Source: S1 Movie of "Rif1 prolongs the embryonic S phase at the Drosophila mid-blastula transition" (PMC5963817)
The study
The authors use live imaging and genetics in early Drosophila melanogaster embryos to ask how DNA replication and the length of S phase are controlled around the mid-blastula transition (MBT, cycle 14), and whether the protein Rif1, a candidate repressor of replication, takes part. These early cycles have no G1; nuclei divide near the embryo surface in a shared cytoplasm until cycle 14.

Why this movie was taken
It is part of the basic description of Rif1 in otherwise unmanipulated embryos. Rif1 is tagged with GFP at its own gene (green); the histone His2Av-RFP (magenta) marks chromatin. Single merged panel, at the ventral midline, 100x oil objective. Z stacks were taken every 1.5 min, and frames should be projections of them. The recording starts at mitosis 10 and runs past the MBT and the onset of gastrulation into cycle 15, so tissue movement is expected. Printed clock (h:min:s) runs from 0 to about 2 h 45 min. Scale bar 4.10 µm.

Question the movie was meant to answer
Where is Rif1 relative to chromatin, and does its distribution change within a cell cycle or from one cycle to the next?

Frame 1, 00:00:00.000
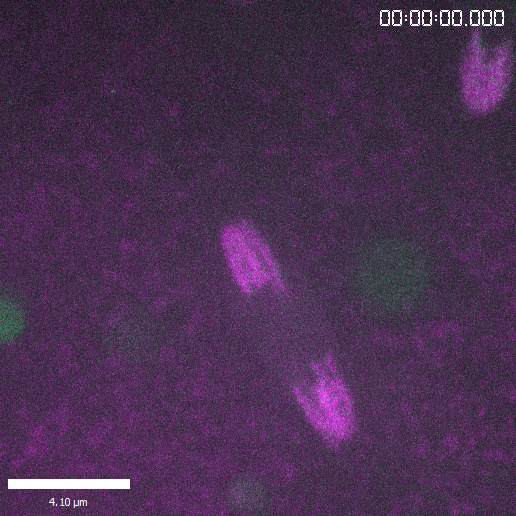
The embryo is a syncytium: its nuclei share one cytoplasm, stocked by the mother with histones and replication proteins, and alternate between S phase and mitosis with no G1. In the early cycles the whole genome replicates within minutes. Around cycle 14, S phase lengthens greatly as blocks of sequence, notably the satellite repeats of pericentric heterochromatin, replicate late. In yeast and mammalian cells, Rif1 recruits protein phosphatase 1, which opposes the kinases that fire origins. A repressor of this kind should sit on the DNA it delays and leave before that DNA replicates, so the movie follows endogenous Rif1-GFP against His2Av-RFP chromatin, cycle by cycle.

The nuclei are now in anaphase of mitosis 10. One spindle has pulled its sister chromatid sets about 5–6 µm apart by the printed bar (which probably understates true sizes in this movie about twofold), with centromeres leading toward the poles and chromosome arms trailing back toward the midzone; a third set belongs to a neighbouring division. All three sets carry a faint Rif1 signal, roughly a third above the nearby cytoplasm, so a little Rif1 is probably already binding chromosomes while most remains dispersed. A fainter haze between the sisters may be soluble protein in the spindle region. The round GFP-channel bodies lack histone and are probably autofluorescent yolk rather than Rif1-filled nuclei.

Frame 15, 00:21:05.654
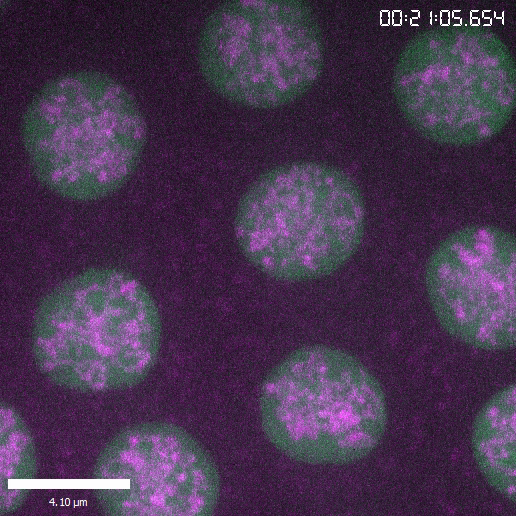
The embryo has run through cycle 11 and is finishing cycle 12, and Rif1 repeats the same round in both. As each mitosis ends, the re-forming nuclei gather Rif1 quickly: within 90 s of anaphase 10, and again at 13:30 in the small, irregular nuclei of early cycle 12, it is bright and concentrated on parts of the chromatin. In cycle 11 it has resolved into a few weak foci by 3:00 and is even by 4:30. In cycle 12, distinct foci stand out at 15:00, a few remain at 16:31, and all are gone by 18:05. Nuclei swell meanwhile, which must dilute Rif1, but dilution alone would not erase foci, so Rif1 probably leaves the DNA during S phase, slightly later in cycle 12 than in cycle 11.

Now the chromosomes are condensing toward mitosis 12, and Rif1 fills the nucleoplasm between the His2Av-rich clumps, still held in by the nuclear envelope. At metaphase 11 the chromosomes lacked detectable Rif1, but by anaphase, 90 s later, every set carried a weak signal, so loading begins before nuclei re-form. Brief binding followed by release fits a repressor with little time to act in these short S phases, though replication itself is not labelled.

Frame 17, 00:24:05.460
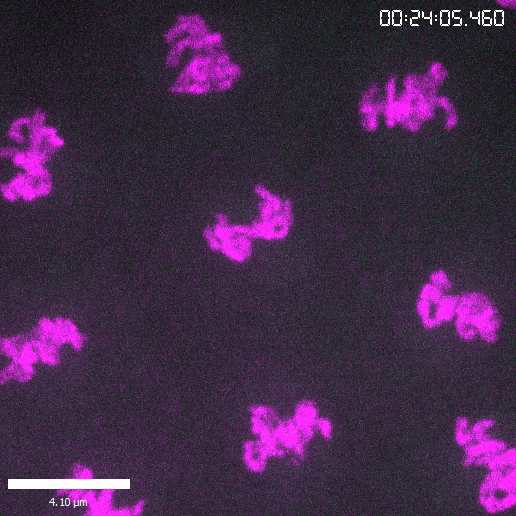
The embryo enters mitosis 12, and Rif1 leaves the nuclear compartment as the chromosomes finish condensing. By 22:35 all the nuclei in view have gone together from clumped chromatin to compact chromosomes with distinct arms, the synchrony expected when mitotic kinase activity rises through a shared cytoplasm. Rif1 then survives only as a weak halo the size of the former nucleus, so the envelope has probably become permeable and Rif1 is leaking out. In fly syncytial mitoses, the envelope opens first near the spindle poles, and its remnants could slow that escape.

By 24:05 the halo is gone and the chromosomes carry no detectable Rif1. They are in late prometaphase or metaphase, with no clear sister separation. The GFP background between nuclei looks slightly higher than before, which favours dispersal over destruction, though some degradation is possible. Rif1 stays off chromatin even where it has access, so mitotic phosphorylation may also block its binding.

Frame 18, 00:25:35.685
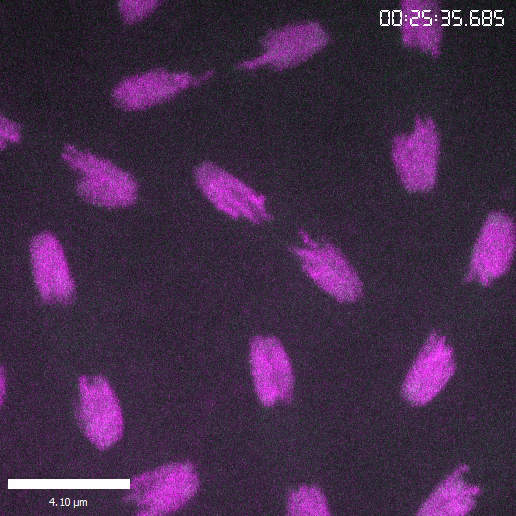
The embryo has passed through anaphase onset in mitosis 12, and Rif1 is starting its return to chromatin. Within 90 s every chromosome group in view has split: sister sets lie about 4–6 µm apart, packed into smooth ovals, with the last arm tips trailing toward the midzone. Such synchrony fits APC/C activation across the shared cytoplasm, with separase cutting cohesin and cyclin destruction lowering Cdk1 activity.

A faint Rif1 signal now overlaps the His2Av in every set, roughly 40–50% above the cytoplasm, where metaphase chromosomes showed almost none 90 s ago. It follows the whole set, including trailing arms, with no consistent bias toward the leading, centromeric end, so this early binding is probably general rather than confined to pericentric satellites. With arms still trailing, Rif1 is probably binding exposed chromosomes before nuclei re-form, as falling kinase activity and rising phosphatase activity lift the mitotic block. That would place it on DNA before the next S phase. The same weak signal was present in anaphases 10 and 11, so this is a regular step of mitotic exit.

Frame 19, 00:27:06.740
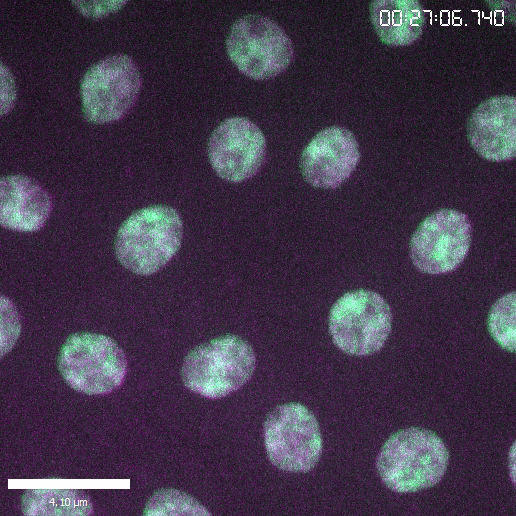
The embryo has left mitosis 12 and begun cycle 13, and its new nuclei have loaded Rif1 within about 90 s. Every compact anaphase set has decondensed into a smooth, round nucleus about 2.2 µm across, so envelopes have probably re-formed and nuclear import resumed. As Rif1 concentrates in the nuclei, the GFP background between them falls, which suggests uptake of the pool dispersed in mitosis rather than new synthesis.

Rif1 spreads through the chromatin but is densest in a few patches, often one large patch to one side. Centromeres cluster at the poleward side after anaphase, so these are probably pericentric satellites, though neither is labelled. With no G1, S phase should be starting as Rif1 is loaded, so a repressor could act on these sequences at once.

Measured above the cytoplasm, Rif1 on chromatin has risen about sixfold since anaphase. A little therefore binds exposed chromosomes, but most arrives once nuclei re-form and import resumes.

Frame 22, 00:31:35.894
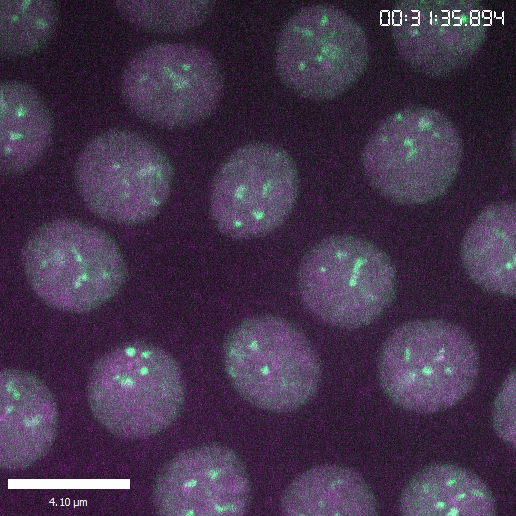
The embryo is in early cycle 13, probably in S phase, and Rif1 is leaving most of the genome while staying on a few sequences. By 28:35 the broad Rif1 signal has resolved into bright clusters, by 30:05 into compact foci over a dim nucleoplasm, and now the foci are smaller and fainter. Nuclear diameter rises from about 2.2 to 3.1 µm, a two- to threefold volume gain that dilutes everything. Dilution alone, however, would not shrink foci: in one nucleus a bent Rif1 bar loses its side arm within 90 s.

Rif1 is therefore probably released from bulk chromatin first, then piecemeal from the remaining foci. These often lie toward one side of the nucleus, as clustered pericentric satellites would, and stepwise release could let such blocks replicate in turn. Compaction or bleaching may contribute.

In cycle 12 the foci had gone about 4.5 min after similarly small, bright nuclei; here they persist at that age, so Rif1 release may be slowing as the MBT approaches.

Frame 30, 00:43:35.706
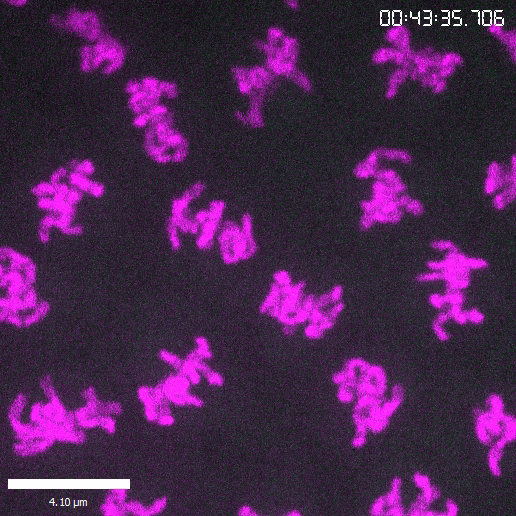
The embryo has finished cycle 13 interphase and reached mitosis 13, with Rif1 completing its release from DNA well before the chromosomes condensed. The foci shrank and faded further by 33:06 and were gone from nearly all nuclei by 36:06, about 6–9 min after Rif1 loading, against roughly 4.5 min in cycle 12. This supports slower release as the MBT nears. Even, dim nucleoplasmic Rif1 remained until 40:35, so Rif1 probably left chromatin before it left the nucleus. That order would give the last Rif1-bound satellites a few minutes to replicate before mitosis.

One nucleus at the field's edge still held a bright focus at 39:06, as it was moving out of view. By 40:35 its foci were gone, but it was misshapen and its His2Av diffuse while its neighbours' chromatin was already granular. It may be delayed or abnormal; its foci argue against bleaching alone erasing the others.

By 42:05 the chromosomes had condensed without Rif1, and the cytoplasmic GFP background had risen, again favouring dispersal. They are now more compact, with projecting arms but no clear sister separation, probably in late prometaphase or metaphase.

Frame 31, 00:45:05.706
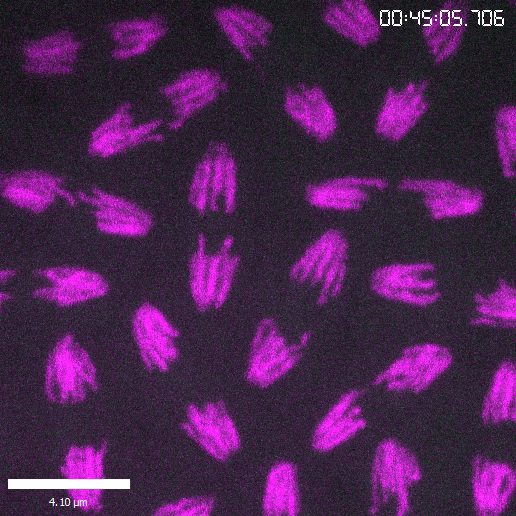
The embryo has entered anaphase 13, its last synchronous syncytial division, and Rif1 has barely begun to return to the chromatin. Within 90 s every chromosome group in view has split, which supports the late prometaphase or metaphase reading and again fits APC/C acting across the shared cytoplasm. Sister sets lie about 3–3.5 µm apart, drawn into slender parallel chromatids with their arms trailing toward the midzone. Some sisters carry mirror-image long arms whose tips almost meet, as expected if the longest arms separate last.

Most facing tips are separated by a visible gap and no obvious bridge persists, so the genome, including late satellites, was probably replicated and untangled before separation, though fine DNA threads would escape detection.

Rif1 lies only about a tenth above the nearby cytoplasm, but does so over every set, and the cytoplasmic GFP background is little changed. The sets are closer together than in anaphase 12, where the signal was several times stronger, so this is probably an earlier moment of the same loading. Anaphase onset alone is therefore not enough for strong Rif1 loading; it probably awaits further loss of Cdk1 activity, nuclear re-formation, or both.

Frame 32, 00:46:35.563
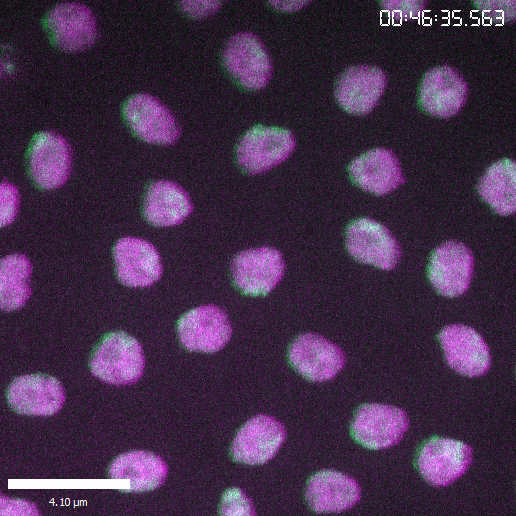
The embryo has left mitosis 13 and begun cycle 14, the MBT cycle, and Rif1 has returned to chromatin everywhere at once. Within 90 s the separate chromatid arms have merged into smooth, oval nuclei about 2 µm long, so envelopes have probably re-formed and import has resumed. Rif1 now covers most of the His2Av chromatin while the GFP background between nuclei falls, again favouring uptake of the dispersed pool. This supports the idea that, after a trace of binding in anaphase, the bulk of loading awaits mitotic exit.

Rif1 is fairly even, with only modest, diffuse enrichments and no compact foci yet. The Rif1 edge lies on much the same side of most nuclei, so it is probably a slight offset between channels rather than binding at the envelope.

Loading thus looks much as it did at the start of cycle 13. If Rif1 helps lengthen S phase 14, the difference should lie in how long it stays, or how much binds, rather than in when it arrives.

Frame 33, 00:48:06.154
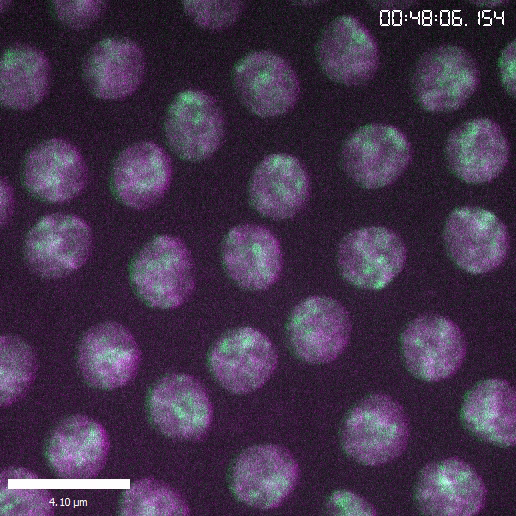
Nuclei in early cycle 14 are expanding and probably starting S phase, while Rif1 goes from near-even coverage to a patchy distribution. In 90 s they have rounded up from about 1.7 to 2.1–2.2 µm across, roughly doubling in volume, and His2Av has dimmed as chromatin decondenses. Rif1 now stands out in irregular patches and short bars over a weaker nucleoplasmic signal, often grouped in one part of the nucleus, as clustered pericentric satellites would be.

Fading His2Av makes Rif1 look more prominent in the merge, but dilution alone would not make it patchy. Rif1 is probably leaving bulk chromatin, or being retained or still gathered on satellites; bulk DNA may also simply be unfolding around compact, Rif1-rich blocks. The patches lack the sharp edges of mature foci.

In cycle 13, Rif1 also resolved into clusters about 90 s after loading, so the two cycles have not yet diverged. Any contribution to a longer S phase 14 should show in how long these patches last.

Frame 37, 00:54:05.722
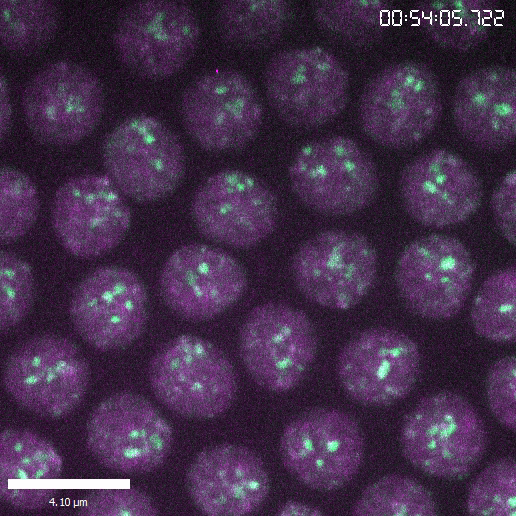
Rif1 is now held on a few chromatin blocks for longer than in cycle 13, the first clear divergence of the MBT cycle. The broad patches resolve into clusters by 49:35 and compact foci by 51:06, then largely persist: many can be followed to 54:05, still bright over a dim nucleoplasm. That is about 7.5 min after loading, when cycle 13 foci were already faded and disappearing.

Nuclei have grown from about 2.2 to 2.7 µm, nearly doubling in volume, so foci that brighten further against the nucleoplasm despite dilution indicate retained or locally concentrated Rif1. At the printed scale these nuclei lie only about 3.4 µm apart, some 100 per 1000 µm², against 26.5 reported early in this cycle (PMC5374399), so true sizes are probably about twice those given here. Several foci overlap His2Av-rich spots and group toward one part of the nucleus, which supports compact pericentric satellites, though compaction itself probably sharpens them.

Rif1 has thus probably left most of the genome, freeing it to replicate, while continuing to restrain the satellites, perhaps through protein phosphatase 1. A few foci dim, but no general release is visible. Lower Cdk1 activity, known to accompany cycle 14, could explain the retention.

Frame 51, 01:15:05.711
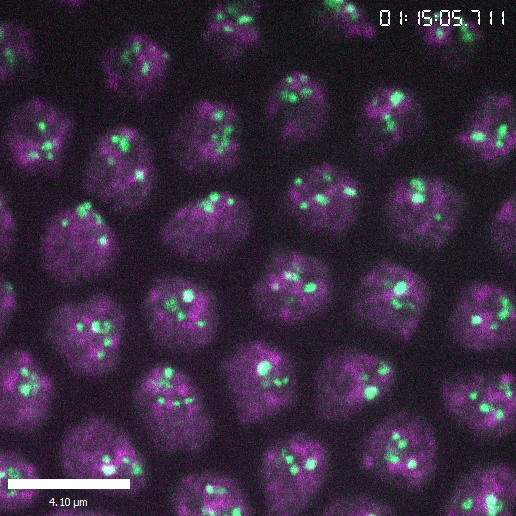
Cycle 14 nuclei are holding Rif1 on selected chromatin blocks, probably while the rest of the genome replicates. Foci persist 28.5 min after loading, about three times as long as in cycle 13. By about 61 min the weak specks and nucleoplasmic haze have largely cleared, leaving bright, compact foci, so Rif1 has probably been released from bulk chromatin or redistributed to these blocks. In one nucleus a thick bar rounds into a single focus within 3 min and then persists to 75 min, as a compacting satellite array might.

Loss is selective: some minor foci fade while bright neighbours remain, so blocks may be released individually. The foci differ in His2Av content, suggesting distinct satellites. Persistence fits delayed replication, but stable binding to heterochromatin alone could look similar.

Meanwhile nuclei stop widening and many become irregular or elongated, with coarser His2Av texture, probably reflecting cellularization and maturing interphase chromatin.

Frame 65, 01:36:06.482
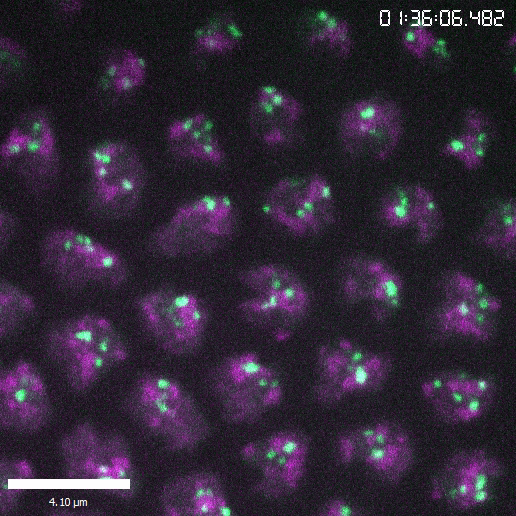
Cycle 14 nuclei are still holding Rif1 on their main chromatin blocks 49.5 min after loading, with no synchronous release. The largest foci can be followed throughout and stay bright. Minor ones are lost unevenly: a nucleus with a row of small specks at 75 min now has only a few compact foci. Some of this may be satellites coalescing rather than Rif1 leaving, because in another nucleus small foci join the large one beside them.

Cycle 14 S phase is known to last roughly an hour, so the lasting foci could mark satellites still waiting to replicate or replicating last. Without a replication marker, Rif1 bound to already copied heterochromatin would look the same.

The nuclei meanwhile narrow from about 2.5 to 2.1 µm and become notched, with clumpier His2Av around chromatin-poor gaps. They are probably elongating along the apical–basal axis with folding envelopes during cellularization; nucleoli could account for some gaps. Condensation for mitosis is unlikely, since no discrete chromosomes appear and Rif1 remains bound.

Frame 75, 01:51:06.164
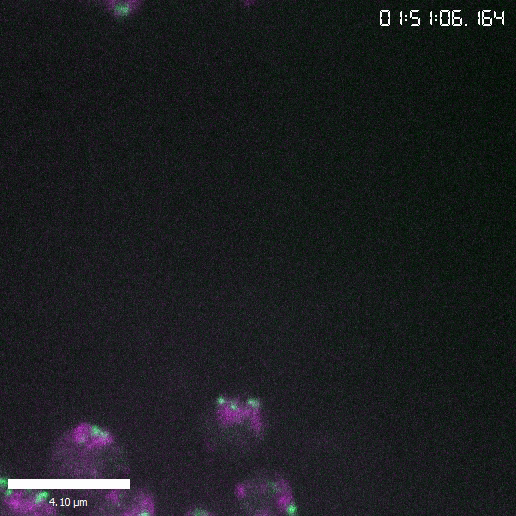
The embryo has begun gastrulating, and ventral cells carry their nuclei out of the imaged depth while Rif1 release is only partial. The nuclear array holds until about 1:43:35. Then nuclei disappear from one side, and by 1:51 nearly the whole field is empty. In the fly ventral furrow, prospective mesoderm cells constrict apically through myosin, nuclei sink basally and the sheet folds inward, which fits this place and time. Departing nuclei shrink to small, faint remnants, as expected if only their tips still lie within the stack. Some remnants still hold Rif1 foci, consistent with pericentric heterochromatin lying apically at this stage.

Before they leave, foci begin to weaken: their brightness over the nucleoplasm falls by about a fifth between 1:36 and 1:43:35, with the array still in place, and by about a third by 1:48, while nuclear His2Av falls by less than a tenth. Sinking should dim both, and foci had held steady for the previous half hour, so some Rif1 is probably already being released as satellites replicate, though bleaching could contribute. The few nuclei left retain foci 64.5 min after loading, so release is incomplete at least in these cells. The emptied field says nothing about Rif1 in the others.

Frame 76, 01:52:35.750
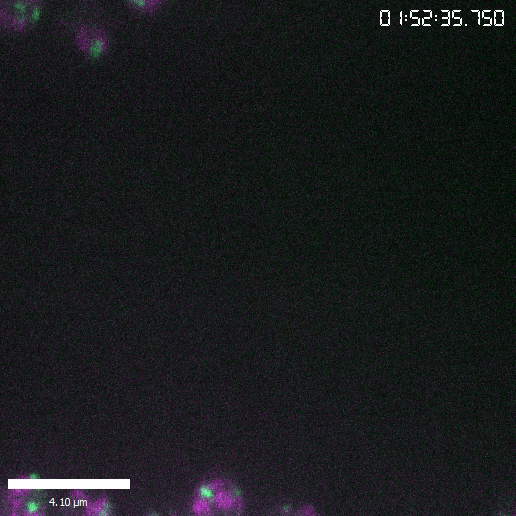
Gastrulation is still moving ventral cells, and the nuclei that come into view continue to hold Rif1 about 66 min after loading. The empty zone is now flanked by nuclei on two opposite sides, as expected if the mesoderm has sunk into a furrow between shallower neighbours, although no membrane or myosin marker confirms this.

On one flank, the nuclei that lay inside the field are gone from their former places, and its visible edge has drawn back about 2.7 µm. This continues the loss of the previous few minutes, so the last ventral cells are probably still being carried into the furrow there. On the opposite flank, up to three nuclei are now visible where there had been one and a trace of another, and their edge has advanced about 1.2 µm into the empty zone. The gap therefore still widens slightly, to about 14.5 µm. Since both edges shift the same way, some sliding of the tissue is also possible; nuclear identity is uncertain across a 90 s gap.

These nuclei show no condensed chromosomes and several have distinct Rif1 foci, so they are probably still in interphase 14. Fainter foci on one flank may reflect depth rather than release.

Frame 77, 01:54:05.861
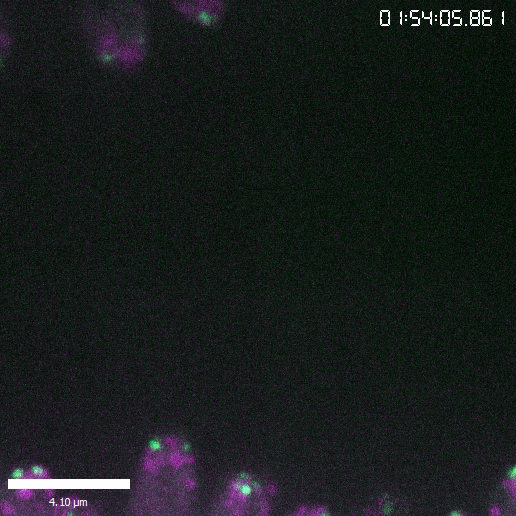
Ventral cells are now converging on the furrow, and their nuclei still hold Rif1 foci about 67.5 min after loading. One nucleus, recognisable by a strong and a weak focus about 1 µm apart, has moved roughly 1.6 µm into the empty zone and a similar distance along it, and its neighbours appear to move with it. The opposite flank has not retreated, so the gap narrows from about 14.5 to 12.6 µm. That argues against simple sliding of the whole tissue and favours cells closing over the sunken mesoderm, although the drift along the gap suggests some tissue flow too.

Several nuclei on both flanks carry their Rif1 foci at the end facing the gap, and some are elongated, blurring away from that tip. Pericentric heterochromatin lies apically at this stage, so the cells are probably tilting their apical ends toward the midline. Some foci remain bright and no chromosomes are condensed, so these cells are probably still in interphase 14 with Rif1 release incomplete.

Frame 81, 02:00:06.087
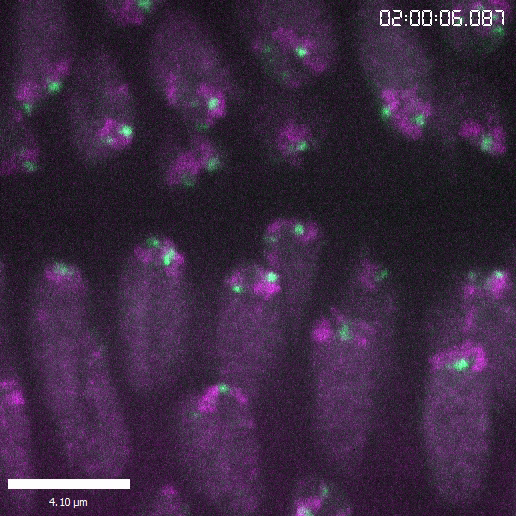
The flanks of the ventral furrow are closing over the sunken mesoderm, and their nuclei still hold Rif1 about 73.5 min after loading. Both sides advance, shrinking the gap from about 12.6 to 3.6 µm in the first 3 min, then slowing to leave little over 1 µm. One flank moves farther than the other in those 3 min, about 5.8 against 3.3 µm, so some tissue drift accompanies the closure. In the fly, the mesoderm's inward pull brings mesectoderm together here, so these are probably mesectodermal and neighbouring ectodermal cells.

The tilted cells show their nuclei side-on: about 5 µm long, 2 µm wide, with Rif1 foci and His2Av-rich clumps at the end facing the midline. This supports apical–basal elongation and apical pericentric heterochromatin. Several clumps lack Rif1 beside a bright focus, so they may have released it or never bound it. Bright foci and absent chromosomes suggest late interphase 14, so depth probably explains part of the earlier dimming.

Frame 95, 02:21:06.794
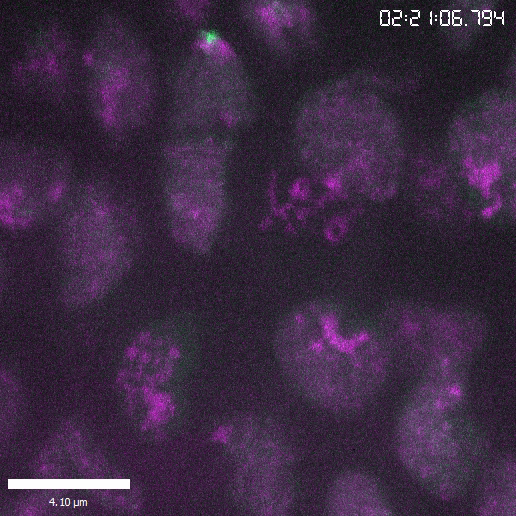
Rif1 is now coming off its last satellites, nucleus by nucleus, and the persistent cycle 14 foci finally disappear. At 2:03 most nuclei still hold bright foci. By 2:10:35, about 84 min after loading, many nuclei next to the closing furrow have lost theirs, while others farther away keep them past 2:13. By 2:21 only one conspicuous focus remains. His2Av-rich clumps stay sharp without Rif1, and bright foci lie beside empty neighbours, so depth or bleaching cannot account for the loss. This weakens my alternative of simple, stable heterochromatin binding and fits release as late satellites replicate, with local control replacing the syncytial clock. Degradation could contribute, though a faint, diffuse GFP signal persists in some nuclei.

Several nuclei now look rounder and up to about 3.7 µm wide, partly because their orientation has changed. Near the midline, mitosis 14 is beginning: by 2:19:35 one cell's His2Av has broken into separate threads and loops, clearer still at 2:21, and a second is granular, with only a faint GFP halo around it. Neither carries Rif1 on its chromatin, so here too Rif1 leaves the DNA before the chromosomes condense.

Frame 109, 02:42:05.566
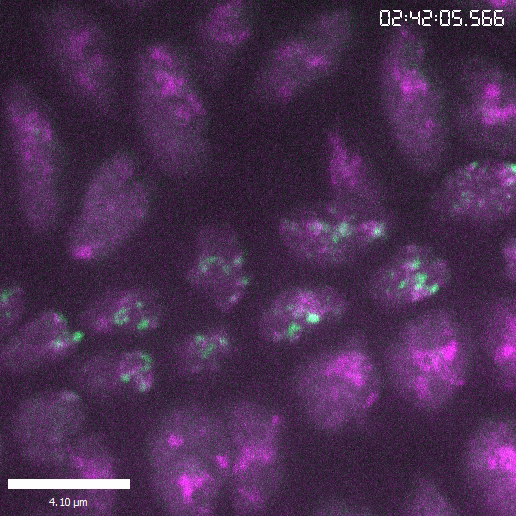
Cells beside the closed furrow have gone through mitosis 14, one after another, and their daughters have reloaded Rif1 in cycle 15. Compact chromosomes are present by 2:22:35, the first small, Rif1-bright daughter appears by 2:24, and other cells are still in anaphase at 2:33. At 2:28:35 neighbours range from prophase to late anaphase. Condensed chromosomes carry no visible Rif1, and separating ones at most a trace, so release precedes mitosis here too. The staggered timing contrasts with the syncytial divisions and fits local control, probably through zygotic String (Cdc25) in the mesectoderm, a known mitotic domain.

Loading is again fast: one pair in anaphase at 2:28:35 is reforming nuclei 90 s later, each with a Rif1 cap on the side facing away from its sister. Centromeres lead there, so the cap probably marks clustered pericentric heterochromatin. Such caps resolve into several bright foci by 2:39 that persist now. Cycle 15 is known to start S phase without G1, so Rif1 could again delay satellite replication.

The larger flanking nuclei have not visibly divided. One kept a last focus until about 2:28; now they lack foci despite His2Av-rich clumps and are probably in G2 of cycle 14. Rif1 binding thus follows each cell's own cycle, not embryo age or heterochromatin alone.

